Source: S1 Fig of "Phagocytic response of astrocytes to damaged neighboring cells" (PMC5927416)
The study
The authors use a short-pulsed laser to damage single cultured cells, either primary mouse cortical astrocytes, neurons or cells of an established astrocyte line, and film how nearby non-irradiated astrocytes behave.

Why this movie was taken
It is the example for the established astrocyte type-I line (Ast-1, ATCC CRL-2541), to compare with primary astrocytes. One cell is targeted with the laser in the nucleus or cytoplasm, at a dose meant to kill it; a neighbouring astrocyte is left untouched. Single panel, phase contrast, 63x oil objective, 37°C and 5% CO2; no fluorescent marker. The printed clock runs from 00:30:20 to 02:22:40 (read as h:min:s), about 20 s per distinct frame. Scale bar 10 µm. Not stated for this file: which cell is targeted, the clock time of the laser exposure, the laser used, the substrate (glass or Matrigel), and what the horizontal lines in the field are.

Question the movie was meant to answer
What, if anything, does an Ast-1 astrocyte do after a neighbouring cell is irradiated, and when and where in the cell?

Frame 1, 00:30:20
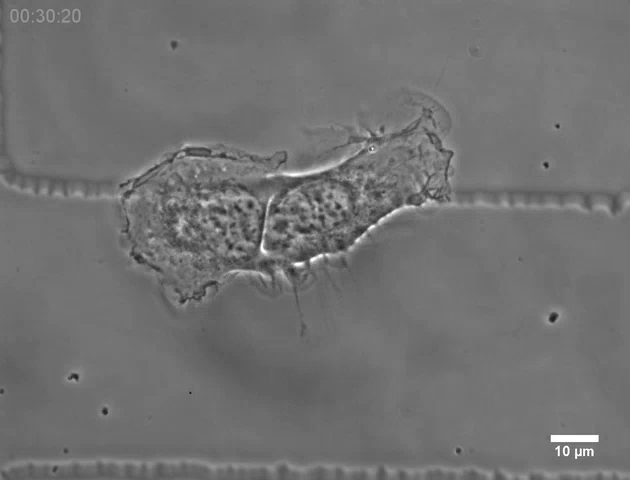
Two Ast-1 astrocytes, flat and adherent, sit pressed together as an isolated pair, and the experiment will ask whether one of them reacts when the other is fatally injured by the laser. Cells like these move by polymerising actin at thin lamellae, anchoring through adhesions and pulling with actomyosin. A dying neighbour could alter that balance by releasing ATP or other contents, by passing signals through gap junctions, or simply by letting go of a shared contact under tension.

At this point both cells look alive and motile. Each holds a large nucleus full of dense bodies, probably nucleoli and the heterochromatin clumps typical of mouse cells, surrounded by granular cytoplasm without obvious blebbing or collapse. Dark, folded ruffles mark active margins on their outer sides, away from the contact, as expected if contact suppresses protrusion between cells. The smooth, concave, phase-bright edges flanking the contact are thicker and probably under contractile tension. Fine fibres below the contact, one of them long, are either retraction fibres left by a withdrawing edge or filopodia; only movement will tell. A narrow bright seam separates the cell bodies, though phase contrast cannot show whether they are coupled. Nothing here identifies the target or shows that irradiation has occurred.

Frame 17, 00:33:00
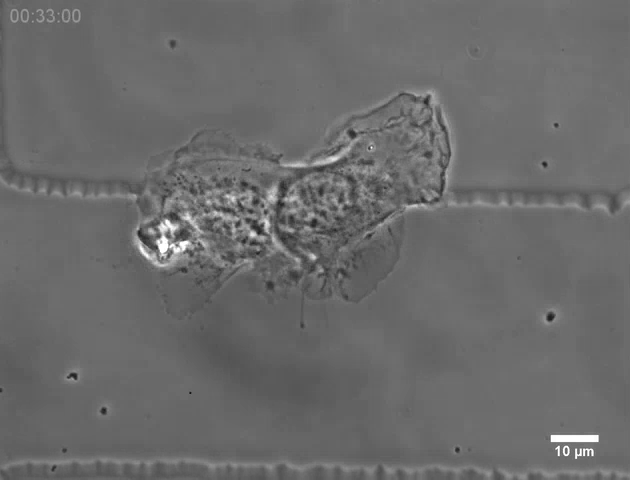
The left-hand Ast-1 cell has now been fatally injured, which identifies it as the target, and its neighbour remains intact. The damage appears abruptly between 00:32:40, when the target was still pushing out fresh veils on both flanks, and 00:33:00. A refractile, disrupted mass forms at the far end of the target's cytoplasm, probably the laser site. Its granules coarsen, its ruffles vanish, and its margins lie flat and ragged. This fits membrane rupture, with calcium entry and loss of ATP stopping actin turnover, though phase contrast cannot prove permeability. The old straight seam becomes a curved, blurred boundary, suggesting altered tension across the contact.

The neighbour's large lower lamella is not clean evidence of a response: it was already emerging by 00:31:40, before visible damage, and has simply kept growing. Its upper margin has become darker and more folded, within its earlier ruffling range. That lower lamella also corrects my earlier idea that protrusion was confined to outer margins. The long fibre stays fixed, favouring a retraction fibre.

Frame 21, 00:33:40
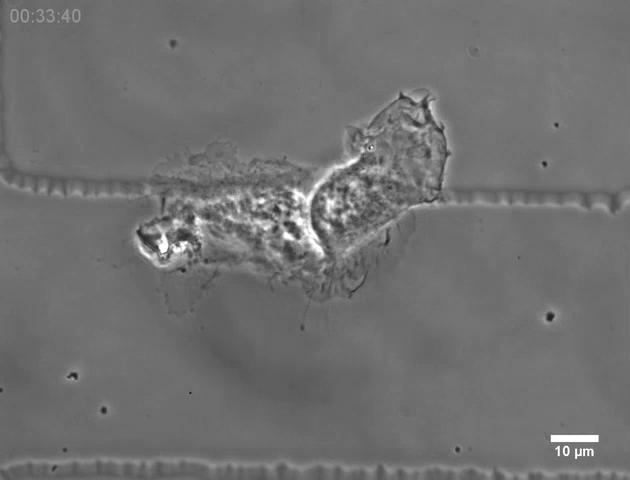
The surviving Ast-1 cell now shortens toward its outer end, its first clear change after the injury. Its contact-side edge and nucleus move away from the target's laser-damaged end by roughly 7 µm in 40 s, while its far margin stays nearly fixed. The lower lamella stops growing and collapses into folds and fine fibres, so actin-driven protrusion there has given way to withdrawal. The upper flank keeps a small ruffle, showing that actin is still active.

The contact probably still holds, because the dead cell's granular body stretches along with the retreating edge, with no open gap. The target also narrows, leaving ragged, thin remnants on the substrate.

The edge moves faster in the first 20 s than the second, which fits release of stored tension once the target stops pulling back. Active myosin contraction, perhaps triggered by calcium or released ATP, could add to it or produce it alone. The long fibre tilts as its base moves and its tip stays put, strengthening the retraction-fibre reading.

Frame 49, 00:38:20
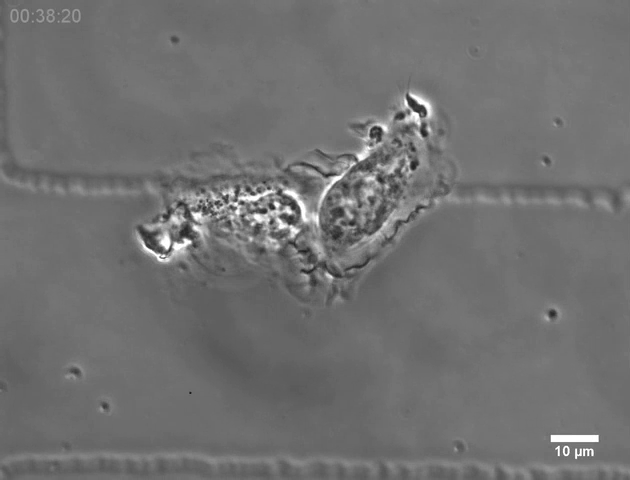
The surviving Ast-1 cell resumes protrusion, and some of it now lies beside the dying neighbour. The lower flank reverses first: folded, spiky ruffles appear by 00:35:00, a thin veil spreads toward its outer corner by 00:36:00, and a ruffled border then follows nearly the whole flank. The lower lamella's collapse was therefore brief, not a lasting switch to withdrawal. From about 00:37:00 thin folds also extend from the upper end of the contact toward the dead cell's remnants, growing into a folded lamella by 00:38:20.

Meanwhile the far tip thickens into compact folds and narrows, though the outer flank stays spread. Actin assembly, probably Rac- and Arp2/3-driven, may be shifting toward the contact, through released ATP, lost contact inhibition or relaxed tension.

The contact edge barely moves now, favouring brief elastic recoil over sustained contraction. The target shows no renewed ruffling. A focus shift at 00:38:20 makes its granules' sharper look and the apparent gap unreliable.

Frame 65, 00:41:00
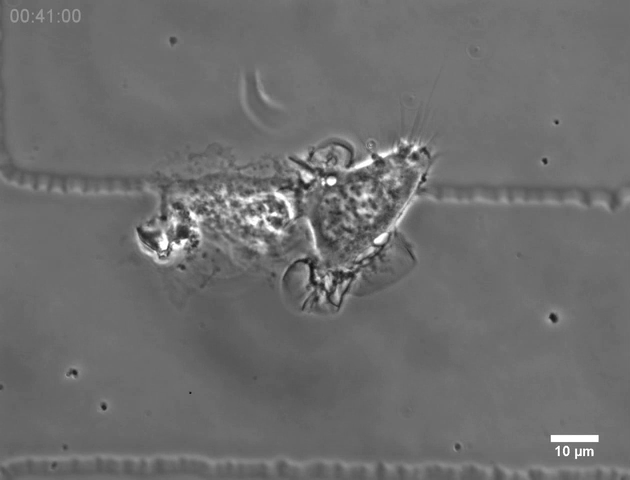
The surviving Ast-1 cell is repolarising: its far end withdraws while new protrusions gather mainly around its contact with the dead neighbour. The far tip pulls in steadily by about 9 µm, trailing fine retraction fibres, and the outer flank that had stayed spread folds into a smooth edge. This steady pace suits actomyosin contraction with adhesion release better than elastic recoil. The contact edge advances only slightly, so the cell mostly shortens.

At the contact's upper end, a rounded lamella balloons out by 00:40:20, then curls back. At the lower end, a second curves beside the target by 00:41:00. A third veil spreads from the lower flank, away from the target, so any directional cue is not exclusive. Phase-bright vacuoles appear at the bases of the upper and lower-flank ruffles, probably macropinosomes formed as they close over fluid; engulfment of the dead cell is not shown.

The target stays inert, consistent with death.

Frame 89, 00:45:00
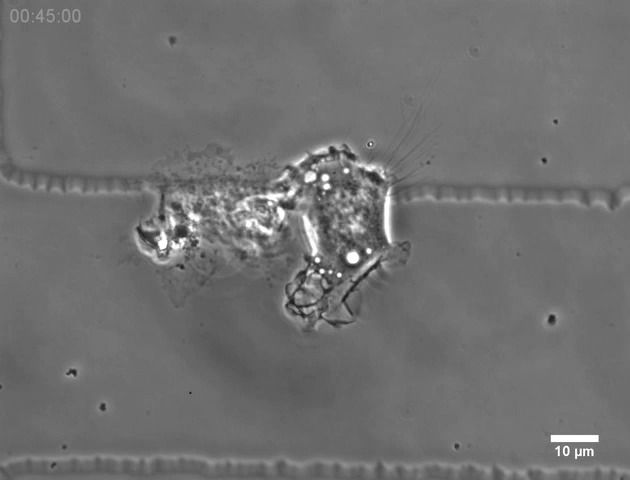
The surviving Ast-1 cell now has a quiet rear facing away from the dead neighbour and actin-rich protrusions at both ends of the contact. Its far side withdraws another 8 to 9 µm, about half in the first 40 s, then slows into a smooth, phase-bright edge with retraction fibres behind it. Adhesion release under myosin tension, then contraction against a rounder, thicker body, would fit this slowing.

The veil spreading away from the target folds back, so protrusion becomes more biased toward the contact, though lower ruffles persist. From 00:44:20 granular cytoplasm fills the upper protrusion; by 00:45:00 its dark folds reach the dead cell's nucleus, whose outline looks smaller and distorted. Pushing and the dead nucleus's own collapse are both possible; engulfment is not shown.

Elongated vacuoles under the lower ruffle round up into one about 3 µm wide, and smaller ones appear beneath both active regions, strengthening the macropinosome reading. Such uptake could retrieve membrane as the cell shrinks, or sample fluid from the dead cell.

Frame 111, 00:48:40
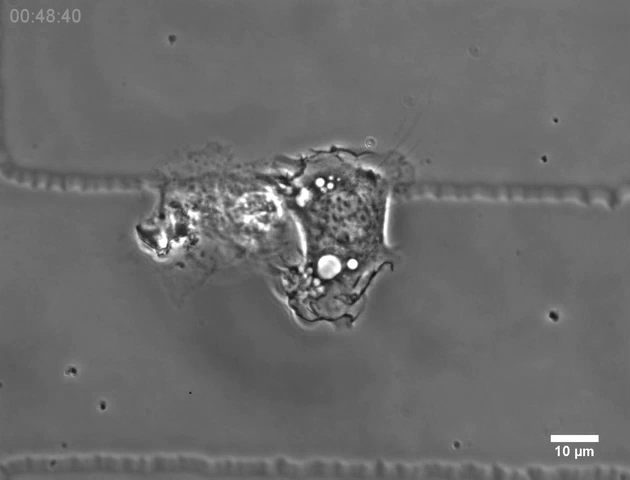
The surviving Ast-1 cell stops shortening and begins to re-spread, while taking up fluid heavily. Its smooth far edge holds still, and the contact edge advances about 2 µm toward the dead neighbour, so spreading now outweighs contraction.

A new phase-bright vacuole shows the uptake most clearly: it starts as an elongated pocket at the base of the lower ruffle by 00:45:40, becomes a teardrop with its tail toward the ruffle, and rounds to about 5 µm by 00:47:00. Smaller vacuoles cluster behind it. This strongly supports macropinocytosis, with swelling or fusion probably enlarging the vacuole. An irregular bright body near the upper contact could be another vacuole or target debris.

Protrusion shifts rapidly: the lower veil away from the target spreads, then folds, and a contact-side veil follows at 00:47:40. From then a lamella widens along the upper flank, and by 00:48:00 another spreads over the retraction fibres. The rear is therefore less uniformly quiet, and the bias toward the contact weaker, than I suggested.

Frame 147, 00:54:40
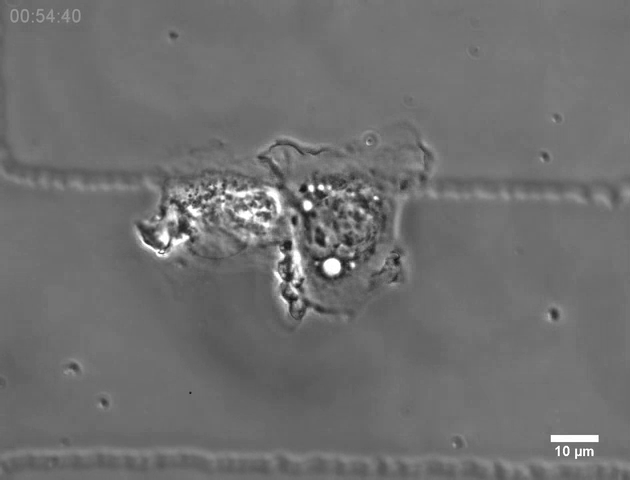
The surviving Ast-1 cell keeps re-spreading and now protrudes around most of its perimeter, so its earlier shortening was temporary and the bias toward the dead neighbour is weak. A thin lower lamella spreads by 00:50:40. By 00:51:40 veils flank it beside the target and at the outer corner, then fold back. The contact-side veil compacts into a thick ridge with bright pockets, probably where adhesion failed and retrograde actin flow won. A rounded lamella at the upper contact follows by 00:53:40, then begins folding, while the outer upper lamella keeps enlarging. The far body edge creeps out about 2 µm and loses its bright halo, consistent with flattening.

Meanwhile the large vacuole shrinks from about 5 to 4 µm, and its smaller companion roughly halves, mostly after 00:51:40. This fits macropinosomes losing fluid and membrane as they mature. The irregular body near the upper contact rounds up and stays beside the survivor's nucleus, favouring a vacuole over debris. Nothing shows target engulfment.

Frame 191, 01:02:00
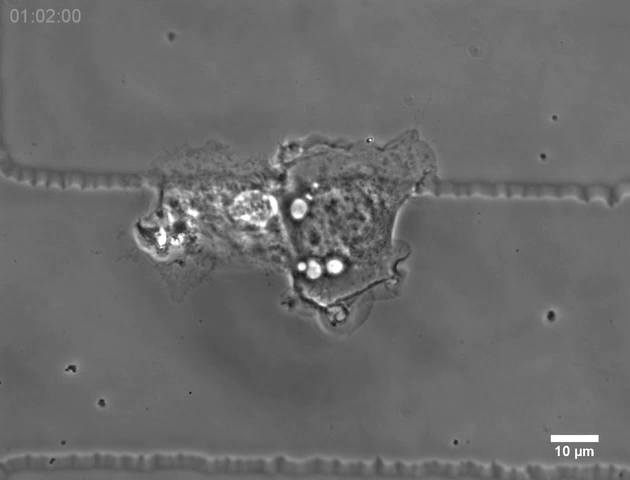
The surviving Ast-1 cell now takes up fluid mainly along its contact with the dead neighbour, while its body stays in place. The thick contact-side ridge was more than a failed protrusion: by 00:55:40 its bright pockets have merged into an elongated one, and by 00:57:00 a round vacuole of nearly 4 µm sits beside the older one. A second pocket becomes a tube about 11 µm long by 00:59:40, then an oval near the nucleus by 01:01:00, rounding by 01:02:00. This fits fluid trapped by collapsing folds, sealed off and rounded by membrane tension. The uptake could carry in contents leaked by the target, but no engulfment of its body is visible.

The older vacuole keeps shrinking slowly and its small companion disappears, again suggesting maturation or fusion.

The lower lamella spreads until 00:58:20, folds into a ridge, then sends out a new rounded veil. The outer upper corner cycles similarly, so protrusion remains widespread without net migration. The target shows no motile recovery.

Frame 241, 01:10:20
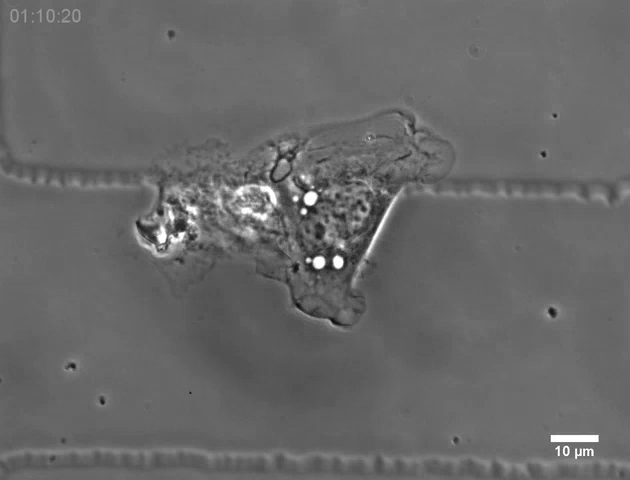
The surviving Ast-1 cell is repolarising again, giving up its far side and concentrating protrusion into an upper and a lower lobe. The lower outer corner holds folded ruffles until about 01:06:20, then pulls in by roughly 7 µm. This leaves a straight, phase-bright margin, probably thick and held taut by actomyosin between the lobes. As it withdraws, a rounded lamella appears at the outer upper corner by 01:07:40 and becomes the broadest protrusion by 01:10:20. It spreads away from the dead neighbour, further weakening any simple attraction; the nucleus and vacuoles shift only slightly, so migration is not established.

Veils at both ends of the contact still spread and fold. Folds at the upper end form a dark-rimmed loop 4 to 5 µm long by 01:10:20, perhaps a macropinocytic cup not yet sealed. The existing large vacuoles all shrink, and small ones appear beside the upper one by 01:09:00, consistent with maturation plus fresh uptake or fission. The target remains inert, with no visible engulfment.

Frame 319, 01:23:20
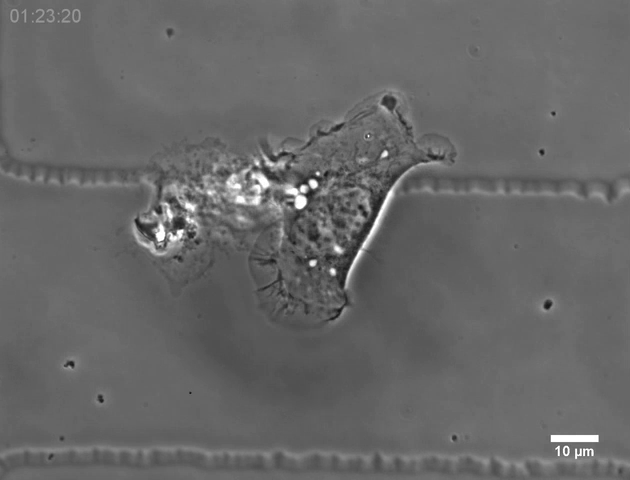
The surviving Ast-1 cell remains a spread crescent with a taut rear, still cycling its protrusions and drinking fluid, and it tugs the dead neighbour's body aside. The loop at the upper contact was probably a macropinocytic cup: a vacuole of about 3.5 µm replaces it by 01:12:40, but that one is lost from view by 01:13:20, as a second fold beside it closes. The resulting vacuole, nearly 5 µm across by 01:14:40, moves toward the nucleus and shrinks to about 3 µm by 01:19:00. The older lower vacuoles roughly halve, again fitting maturation.

The outer upper lamella spreads by 01:14:40, then folds back by 01:19:00. Between 01:18:20 and 01:20:40 the target's distorted nucleus is drawn about 4 µm toward the upper flank, and its body lifts 5 to 6 µm clear of the lower contact. The nucleus swings partly back by 01:21:40, then is drawn up again. Survivor traction on an elastic remnant is likely, since the target shows no motility of its own. Meanwhile a ring-shaped pocket of 4 to 5 µm appears beside the target's nucleus at 01:19:40, becomes an elongated bright vacuole by 01:21:40 and rounds to about 3 µm by 01:23:20. Uptake therefore occurs right against the dead cell, but whether it carries fluid or debris cannot be seen.

By 01:23:20 a ribbed, fan-shaped lamella occupies the cleared side, consistent with local relief of contact, though earlier veils formed there too. The rear margin bows inward between its anchored lobes, suggesting actomyosin tension. Engulfment of the whole body is not shown.

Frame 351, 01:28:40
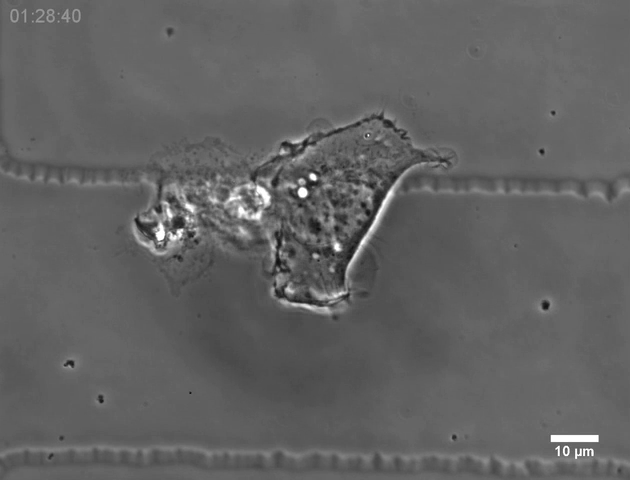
The surviving Ast-1 cell fails to hold the space beside the dead neighbour: its new lamella collapses, and the cell becomes more compact. The target's nucleus and body meanwhile swing back about 3 to 4 µm, nearly to where they lay before being pulled, with about half of that return by 01:24:20. The earlier displacement was therefore a reversible tug, with the remnant probably tethered and elastic, not a lasting detachment. The ribbed fan spreads until about 01:25:00, then folds back by 6 to 7 µm within a minute into a dark ridge along the cell edge. Weak adhesion beneath it probably let retrograde actin flow and myosin pull outpace assembly; the returning remnant may also have crowded it.

A thin veil at the upper flank folds over the same period, and the outer upper corner withdraws about 4 µm. Protrusion then restarts at the lower end, where veils form by 01:27:00 and mostly fold into a thick ridge by 01:28:40. The taut rear barely moves.

As folds clear from the contact, a continuous survivor edge separates it from the large bright body, so that body is target material, probably its condensed nucleus, not a vacuole. The survivor's upper edge begins to arch over it, but engulfment is still not shown. Most existing vacuoles shrink or fade, consistent with continued maturation.

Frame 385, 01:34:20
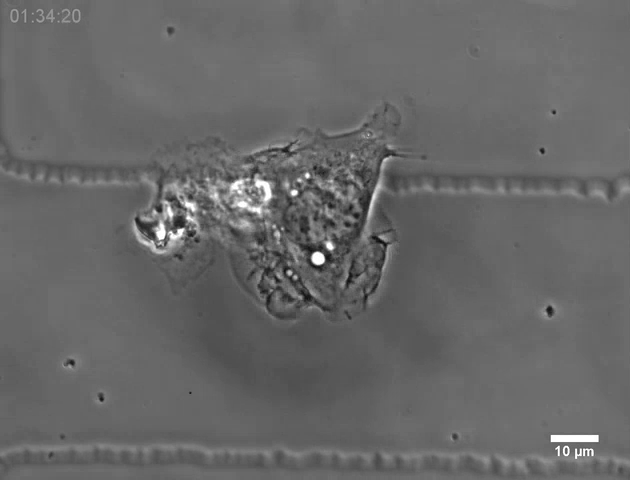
The surviving Ast-1 cell spreads its lower end in two directions while withdrawing its outer upper tail, and it completes another round of fluid uptake. Lower folds form a box-like ring by 01:30:20 and enclose bright pockets by 01:31:40. Several separate vacuoles follow at 01:32:20, move inward and elongate, and from 01:33:40 one round vacuole of about 3 µm dominates below the nucleus. Fusion of macropinosomes, with some fluid loss, is probable, but the merging itself is not resolved. Older upper vacuoles keep shrinking.

The tail holds until about 01:32:20, then the body pulls back roughly 10 µm within two minutes, leaving thin retraction fibres. Such a delay and sudden retreat fits adhesion release under myosin tension. Meanwhile a broad veil re-enters the space beside the target, so the earlier collapse there did not exclude renewed advance. A second veil spreads from the taut rear, so protrusion is still not directed only at the dead cell, which remains inert and unengulfed.

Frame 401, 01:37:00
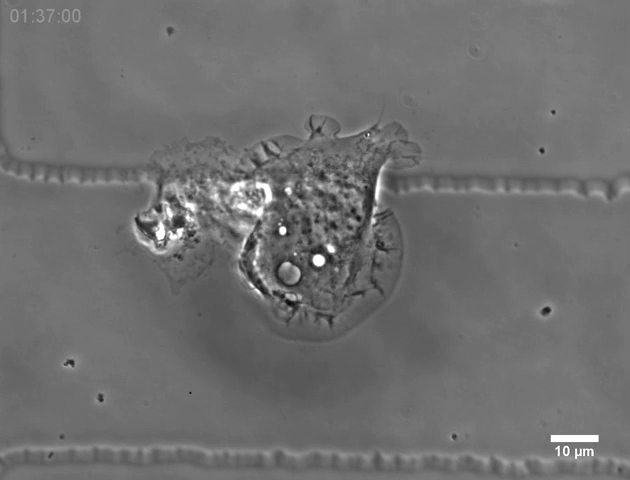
The surviving Ast-1 cell merges its separate lower protrusions into one broad lamella, pointing mostly away from the dead neighbour, and completes another large fluid uptake. By 01:36:20 the lower and rear-side veils form a continuous smooth-rimmed sheet, which advances about 4 to 5 µm at the lower end. Such coherence suggests actin assembly coupled along the edge, with enough adhesion to keep it flat. The contact-side veil spreads until about 01:35:40, then folds back into a thick ridge by 01:37:00, so advance beside the target again fails.

Irregular pockets within the lower folds at 01:35:00 become a vacuole of about 6 µm by 01:35:40, which rounds to nearly 5 µm. This again fits macropinosome closure with early fluid loss; the older vacuole barely changes.

The tail stops retreating, and small rounded veils spread from it and from the upper flank. The taut rear margin above the new sheet persists, and the target remains inert.

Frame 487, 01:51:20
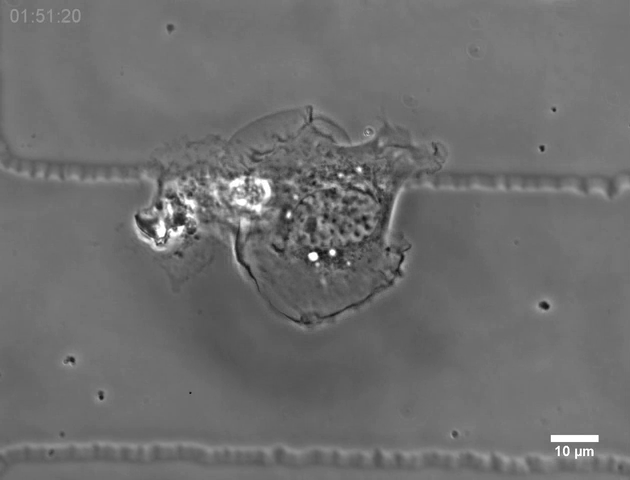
The surviving Ast-1 cell flattens and re-spreads while its edges keep cycling and its large vacuoles shrink. The broad lower lamella collapses into a thick ridge by 01:39:20, so its adhesion was weaker than I inferred. New veils follow at the outer corner by 01:41:40 and beside the target by 01:44:20, then fold, reform and fold again without net advance. Behind them, however, a thin, granule-poor sheet persists. The nucleus gains a clear outline and the taut rear loses much of its halo, consistent with a thinner, better-spread body.

The outer tail reverses its retreat, extending about 5 µm, while the upper flank regains a wide lamella near the target's remnants.

The newest vacuole moves toward the nucleus, falling from 5 to about 3.5 µm by 01:39:20 and 2 µm by the end, as in macropinosome maturation. A ring-shaped fold at 01:49:00 leaves no large vacuole, so ruffle closure is not always productive, and large-scale uptake may be easing. The target remains inert and unengulfed.

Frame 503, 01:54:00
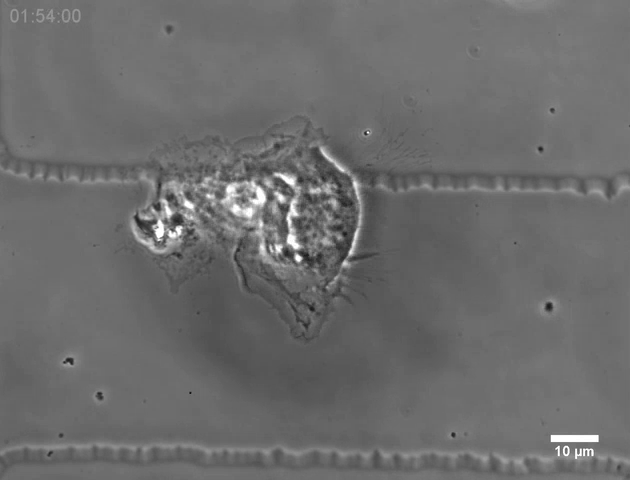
The surviving Ast-1 cell abruptly gives up its outer side and draws its mass toward the dead neighbour, ending the recent re-spreading. The wide upper lamella folds into a dark ridge by 01:52:20, and from 01:52:40 dark folds gather between the survivor's nucleus and the target. By 01:53:00 a bright, curved ridge borders them, before the rear lets go. These are probably dorsal ruffles or surface buckling as the cortex contracts; fluid uptake is possible, but no new rounded vacuole is resolved.

The tail then lets go first: it loses about 18 µm in all, most of it in the 20 s to 01:53:20. The lower outer corner follows, retreating roughly 10 µm by 01:54:00, and the concave rear becomes a convex, phase-bright edge. Retraction fibres mark the lost footprint. Contraction that begins near the contact, followed by release of one rear adhesion after another, would explain this order; the near-instant tail retreat suggests stored tension. The nucleus loses its clear outline as the body thickens, shifting about 4 µm toward the target.

The lower tip meanwhile extends about 3 µm and a contact-side veil persists, so contraction and protrusion occur together. Contraction toward the target is clear; sustained migration and engulfment are not.

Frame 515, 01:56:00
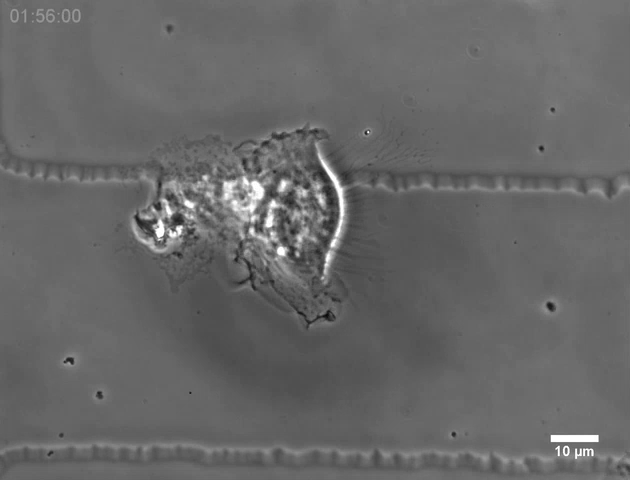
The surviving Ast-1 cell finishes its abrupt contraction and settles against the dead neighbour as a compact, still-ruffling body. Its rear retreats about another 4 µm, almost all by 01:55:00, then stops as a thick, phase-bright edge with many retraction fibres. The nucleus is carried about 2 µm closer to the target, then halts too. Myosin tension may now be balanced by remaining adhesions and the cell's own bulk.

The folds and bright ridge between the two nuclei break up by 01:54:40, and granular cytoplasm moves into their place. A small ring-like fold closes there at 01:55:20, and by 01:55:40 a string of bright, elongated pockets lies at that spot, along the survivor's target-facing side. The contraction folds therefore probably trapped fluid against the dead cell, although thickening of the body could hide older vacuoles and the pockets are not yet round.

Protrusion continues on both flanks: an upper lamella and a veil at the lower tip round out by 01:55:00, then fold into dark, jagged rims. The lower tip gives back its recent 3 µm gain, though thin new veils appear by 01:56:00. Striations along the lower lobe could be actin bundles or wrinkles. The target stays inert and unengulfed.

